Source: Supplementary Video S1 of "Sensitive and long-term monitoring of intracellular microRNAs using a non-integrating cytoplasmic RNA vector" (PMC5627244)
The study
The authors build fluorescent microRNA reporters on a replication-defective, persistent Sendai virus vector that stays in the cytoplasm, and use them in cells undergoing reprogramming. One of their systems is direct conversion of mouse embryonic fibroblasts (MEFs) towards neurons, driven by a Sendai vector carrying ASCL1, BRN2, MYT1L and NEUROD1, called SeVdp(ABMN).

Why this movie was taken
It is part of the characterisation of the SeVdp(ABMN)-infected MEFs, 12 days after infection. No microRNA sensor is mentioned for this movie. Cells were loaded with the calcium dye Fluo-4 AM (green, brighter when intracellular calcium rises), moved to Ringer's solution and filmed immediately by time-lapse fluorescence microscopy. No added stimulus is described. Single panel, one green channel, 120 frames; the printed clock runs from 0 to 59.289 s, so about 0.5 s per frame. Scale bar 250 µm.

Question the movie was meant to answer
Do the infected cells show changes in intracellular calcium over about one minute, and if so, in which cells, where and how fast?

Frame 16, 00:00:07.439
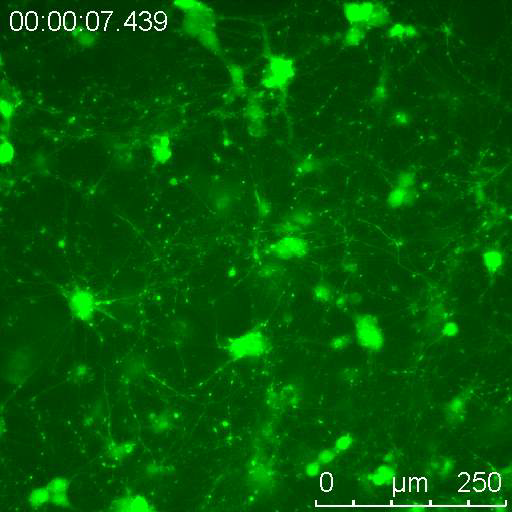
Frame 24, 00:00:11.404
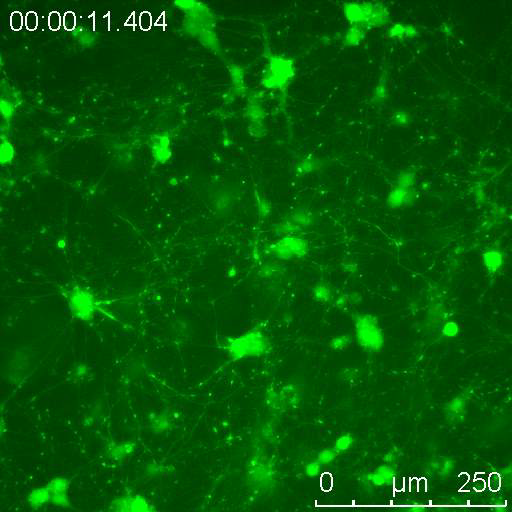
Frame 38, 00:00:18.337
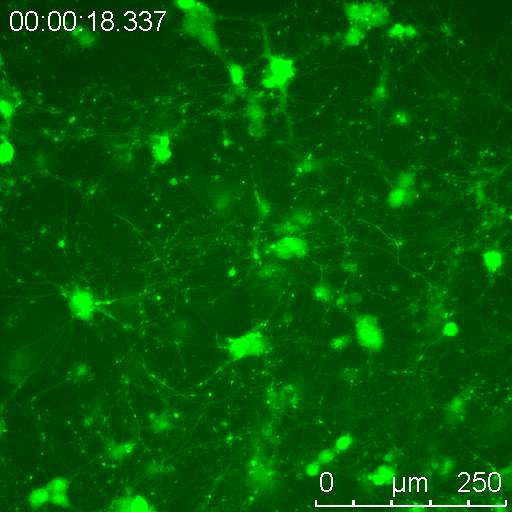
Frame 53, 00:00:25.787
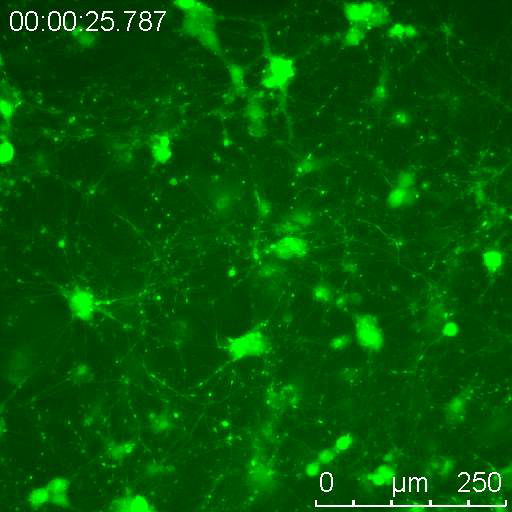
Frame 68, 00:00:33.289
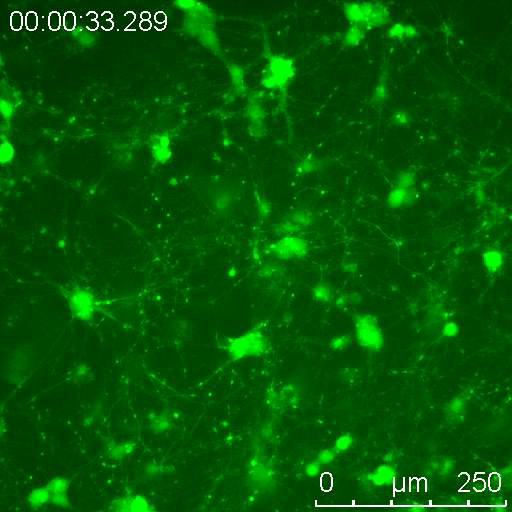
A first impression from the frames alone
A distant round cell fires in time with one cluster neuron during its run, then uncouples. Seen, from the note timings: the round cell's run (11.4, 13.4, 15.4, 18.8, 22.8, 24.8, 26.8 s) shares the same frame with the first cluster body at 11.4, 15.4, 22.8 and 24.8 s and is one frame early at 19.3 s. Every cluster peak from 11.4 to 24.8 s therefore has a partner. From about 29 s the round cell is silent although the cluster body keeps firing, so light from that body's overlying axon is an unlikely cause. Inference: both cells may have a transient common drive, or one may excite the other through a connection that sometimes fails. The match was found after looking, the round cell fires often, and exact-frame matching depends on 0.5 s sampling, so chance remains possible.

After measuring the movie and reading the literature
Two distant converted neurons briefly align, probably by chance
In mouse skin cells turned into neurons, four of the ten calcium flashes of one round cell fall in the same frame as flashes of a steadily ticking cell about 0.4 mm away, but the order of firing flips and so good a match would often turn up by chance among the cells filmed.

The movie shows mouse fibroblasts converted towards neurons, filmed for a minute with a calcium dye. The first reader saw a round cell at lower right flash in step with one body of a cluster about 0.4 mm away, then fall silent while the body carried on, and suggested a common drive or a failing connection. The tests that would decide this (stimulation, blockers, faster filming) cannot be run, and no other movie opened has a calcium signal.

The flashes are real. The round cell is quiet for 11 s, flashes seven times, rests, then flashes three more times at frames 93, 102 and 117. The body ticks 15 times, mostly every 3.5-4 s. Four of the ten round-cell flashes share a frame with the body and a fifth is one frame off, as reported. Two in the run are unmatched, and none of the later three match. 'Silent from 29 s' holds only until about 45.5 s.

The signals are optically separate: at five body flashes during the round cell's silence, its pixels show no consistent rise. Each cell's arbor can be mapped; the body's axon, confirmed on held-out frames, comes within about 38 um of the round soma and appears to cross its neurite. Contact is possible, not shown.

The timing does not support a fixed one-way connection. The round cell trails the body by 0.26 s at one match and leads by 0.56 s at another, against a timing error of at most about 0.12 s.

Evidence against my reading must be stated: in the window picked by the reader, several tests are nominally significant (exact frame p = 0.025; 0.6 frame p = 0.022-0.059; one null at 1.2 frames p = 0.033), and both cells shorten an interval at frame 51. But trace correlation in the run is 0.25 (p = 0.09) and nil outside. When all 55 pairs of active units get the same freedom to choose a window, this pair is the best, yet 72% of shuffles produce one at least as good. The test finds simulated tight driving at least 99% of the time, but coupling with 0.3-0.5 s jitter only 24-64% of the time, so a loose link stays open.

The simplest account, an inference from six body flashes in one run, is chance alignment of two cells with similar intervals. The paper says only that calcium dynamics are rapid; I found no trace or timing in the passages read, Fig. 2 or the supplement. Occasional correlated distant pairs amid sparse activity are known in neonatal ganglion (PMC9522796), and chance coincidence between event trains is well described.

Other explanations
1. Loose transient common drive (about 15%). For: all 5 body flashes at frames 24-51 have a near partner, the lag sign is free under common drive, and body 2 also rises at frame 50. Against: no other unit joins (at most 2 best-window matches for the other 9 units); family-wise 72%.
2. Body 1 excites the round cell through a failing connection (about 5%). For: the body's axon, confirmed on held-out frames also near the round cell (r = 0.96), runs to about 29 px (38 um) from the round soma and appears to cross its neurite. Contact is not shown. Against: the round cell clearly leads once (-0.56 s) and marginally once (-0.21 s) in 5 near-matches, fires unprompted at 28 and 55, and follows none of the 9 body flashes outside the run within 0.6 frame.
3. The round cell excites body 1 (about 3%). Against: the body ticks before and after the run without it, and leads clearly by 0.26 s and just beyond error by 0.13 s in 2 of 5 near-matches.
4. Optical bleed or overlying axon (under 1%): no consistent rise in 5 silent body flashes.
5. Lamp or exposure flicker (under 1%): background steady at the run's flashes.

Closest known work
Nearest: PMC9522796 (opened), neonatal mouse trigeminal ganglion: sporadic spontaneous calcium activity with 129 correlated and 6,547 non-correlated neuron pairs, including one correlated pair 339 um apart. Same: sparse activity with an occasional correlated distant pair. Differs: explanted ganglion, 10-min recordings, all pairs tested. Left as new here: only that these are fibroblast-derived neurons, and the pairing is not established.
PMC3423071 (opened): any two overlapping event series coincide sometimes by chance; co-varying rates mimic synchrony. Same problem; millisecond spikes.
PMC3426566 (opened): cortical cultures switch between asynchronous activity and synchronous bursts; slow frames limit causal inference. Different cells, long recordings.
PMC4021617 (opened): marmoset cells converted with the same four factors, Fluo-4 responses to KCl and field stimulation; no pair timing in the passages read.
PMC4058809 (opened): no match for the words searched.
Other search hits were seen as titles and openings only.

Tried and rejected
NMF splits body 1 because of saturation; replaced by soma edge and axon. Automatic onsets missed body flashes; replaced by half-rise times at peaks read from the traces. Bleed and flicker tested and rejected. The soma-to-axon r = 0.99 of a check was circular, as the mask was chosen on the same frames; the held-out test gives 0.99, and 0.96 near the round cell. My earlier statement that significance is lost once one frame is allowed was too strong: at 1.2 frames one null gives 0.033 and another 0.050. My earlier count of 10 body flashes outside the run was wrong; it is 9. Fixed one-way drive rejected on lag sign. Not possible here: faster sampling, stimulation, blockers, a second calcium movie.

